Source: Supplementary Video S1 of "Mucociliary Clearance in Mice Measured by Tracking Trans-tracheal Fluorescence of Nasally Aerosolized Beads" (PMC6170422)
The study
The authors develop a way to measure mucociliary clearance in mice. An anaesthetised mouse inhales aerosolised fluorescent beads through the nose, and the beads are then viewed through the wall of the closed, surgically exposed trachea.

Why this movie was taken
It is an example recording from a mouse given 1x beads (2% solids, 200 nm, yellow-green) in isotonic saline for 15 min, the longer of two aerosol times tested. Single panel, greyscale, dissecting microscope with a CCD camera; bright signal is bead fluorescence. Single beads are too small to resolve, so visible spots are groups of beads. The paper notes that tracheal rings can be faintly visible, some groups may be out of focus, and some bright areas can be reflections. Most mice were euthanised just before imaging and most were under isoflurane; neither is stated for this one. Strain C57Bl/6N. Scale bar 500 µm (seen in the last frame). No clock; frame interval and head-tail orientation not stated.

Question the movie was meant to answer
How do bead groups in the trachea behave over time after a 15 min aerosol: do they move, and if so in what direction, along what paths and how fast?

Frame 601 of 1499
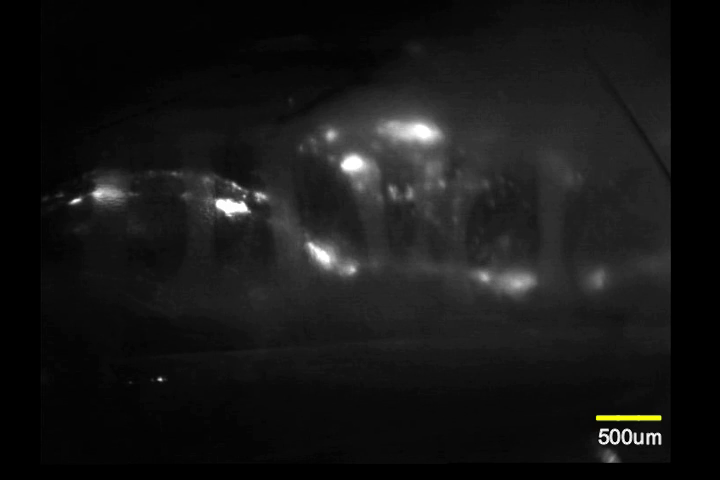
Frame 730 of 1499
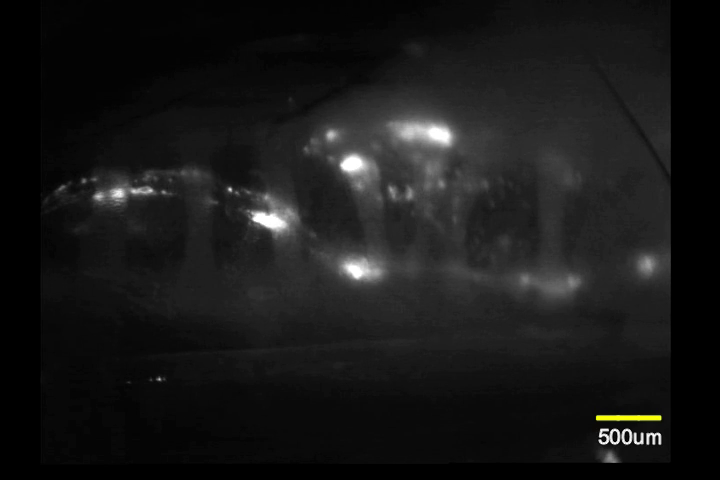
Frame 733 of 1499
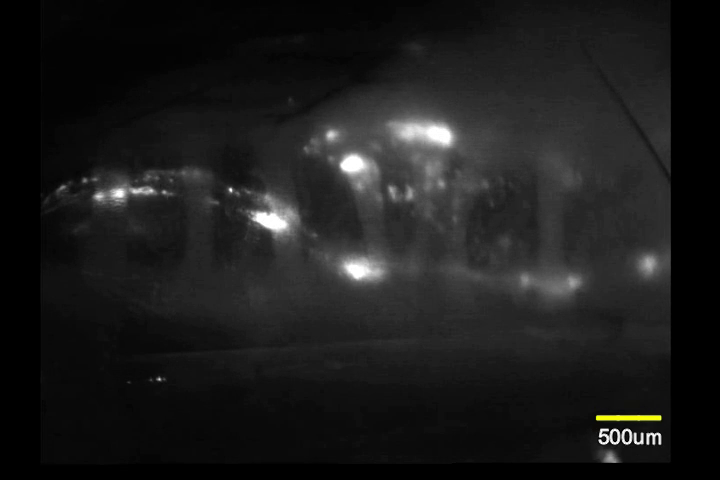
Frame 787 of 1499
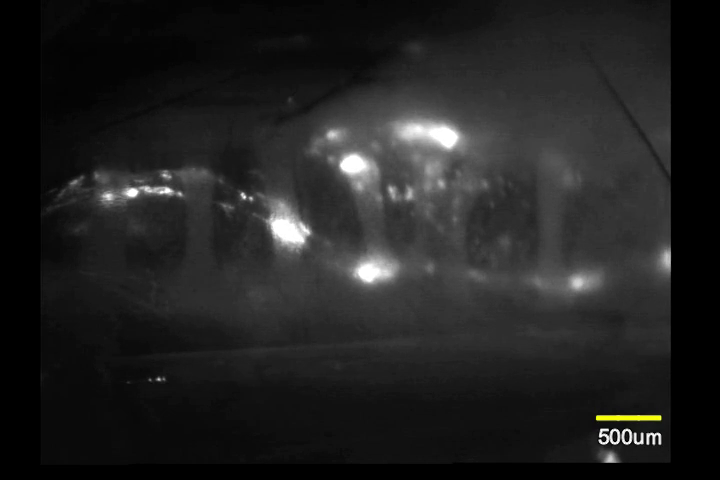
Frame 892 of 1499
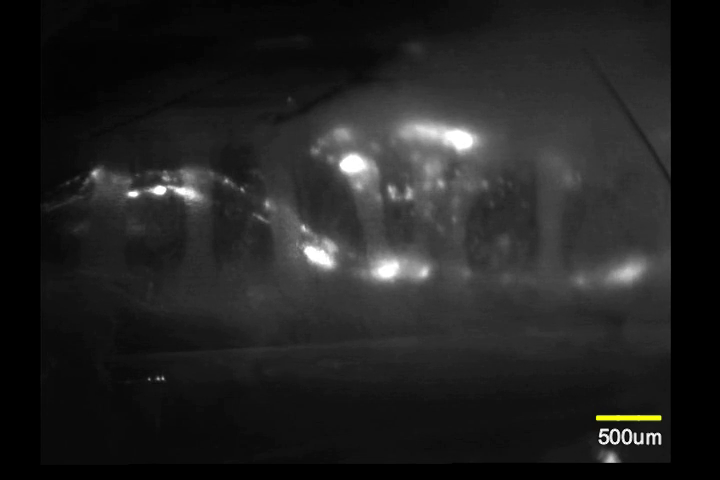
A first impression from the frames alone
A place-fixed slow zone that successive clumps enter, bunch in and leave. Seen: the bright head slows to about 2.6 mm/min past the bend and recovers to about 4. The next incoming group later does the same over the same stretch (about 2.7, then nearly 4). Followers close up as they approach, and gaps reopen beyond. The speeds assume near real-time playback, but the slow-fast contrast does not depend on it. Inference: the epithelium, not the clump, sets the speed here, through sparse or misaligned cilia, stickier mucus or wall curvature. Speed also dips before the oblique stretch, so a link to the ring pattern is possible but unproven.

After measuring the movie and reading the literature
Mucus clumps slow at one tracheal spot
In one mouse windpipe, both bead clumps that crossed a certain half-millimetre stretch slowed there by roughly a fifth to a third and then sped up, and faint specks between them did the same, but two other mice showed no such spot and the cause was not tested.

What cannot be settled comes first. The movie shows neither cilia, mucus nor wall height, so why beads slow is untested. And the two other movies, from other mice, show no equivalent: 0 of 7 usable band crossings slow by 15% or more, against 3 of 6 with the same code here.

Within this mouse the observation stands. I unrolled the curved route into a kymograph; tissue drift was at most 3 px. Only two clumps cross the stretch completely, and both slow there and recover. The reader named the test that would refute this: time leading and trailing edges past fixed points outside the pale band. All 4 edges pass it, running 11-33% slower than just upstream and 20-28% slower than just downstream. A third clump, already inside when the movie starts, speeds up on leaving. Faint specks with the clumps masked run at 2.9-3.7 mm/min inside and 4.3 beyond; their upstream speed is too loosely bounded to use. Early and late halves of the movie give similar profiles (r = 0.73).

Not everything agrees. At some brightness thresholds the slowest window for a leading edge lies just beyond the zone. Peak timing makes the drop look like half, but its upstream window overlaps another band, so the true drop is probably a fifth to a third. The follower closes only slightly, 73 to 66 px, while the later reopening to about 100 px is clear. The reader's bunching is therefore weaker than described.

Real local slowing is my preferred account, at about 65%. Axial speed falls as well, so the bend alone is insufficient, and brightness rises about as speed falls across the zone, although it does not do so along the whole route. Projection from a tilted wall is the main rival: it needs a slope near 40 degrees over about 0.6 mm, which I judge unlikely but cannot exclude. Band glow may exaggerate the dip but does not explain slowing between points outside the band.

A ring effect in general is not supported. Three of six bands here, none of seven elsewhere.

The source paper times rafts over 0.5-1 mm and averages them; none of its eight figures has a position axis. The same laboratory later described patchy, circuitous transport on sparsely ciliated tracheal wall that fails at small breaches. A locally slow site is thus expected in kind. What is left is one example of repeated slowing at one place in a closed trachea. Mapping wall height and cilia in the same trachea would decide it.

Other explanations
1. Projection (wall tilted toward or away from the camera), about 22% as main cause. For: fixed place, beside a bend and a pale band, image blurred there. Against: a 20-30% loss relative to the flanks needs an average slope near 37-45 degrees over about 0.6 mm (arithmetic, not measured); bands C, E, F show no dip. No test possible without depth; part of the dip may be this.
2. Glow or lensing in the band, about 7%. For: bright static bands, blurred spots; deeper dips with peaks than with edges suggest it exaggerates the size. Against: the dip remains in 4 of 4 edges timed outside the band, and peak-per-frame and time-at-a-point agree in sign.
3. Clump-specific drag or crowding, about 4%. Against: 2 of 2 clumps plus masked specks slow at the same place. Only two complete clump passages exist.
4. Time change, splice or drift, under 2%. Against: clumps slow at different frames, no repeated frames, drift at most 3 px.

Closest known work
Nearest opened: PMC8959816 (passages), same laboratory. Same: mouse tracheal wall transport is non-linear, in patches or streams, on sparsely ciliated wall; differs by region; beads do not cross a small epithelial breach, so transport depends on the wall beneath. Left as new here: two successive clumps and specks slowing and recovering at one site along one route in a closed trachea.
PMC12779159 (passages): model; cites Ramirez-San Juan 2020 for spatially uneven ciliated cells in mouse trachea. That paper could not be read here, so its flow maps may already show local speed variation.
PMC5429620 (passages): bead rafts, pooled speeds; no map in passages read.
PMC6170422 (source, opened): stop/go transport cited.
PMC8008965: abstract only, not opened.

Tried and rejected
General ring rule: 3 of 6 bands in S1, 0 of 7 usable in S2 and S3. Bend geometry alone: axial speed falls too. First edge timing merged neighbouring clumps; redone as spatial edges at fixed points, where 4 of 4 edges agree but some threshold and window choices do not. Speck speed upstream of the zone is loosely bounded. Short-baseline speeds in S3 were noisy and were replaced by 40 px baselines. Upper raft in S1 was uninformative, its ring profile contaminated by bright spots. Phase correlation on moving or captioned boxes gave false drift, replaced by fixed features.

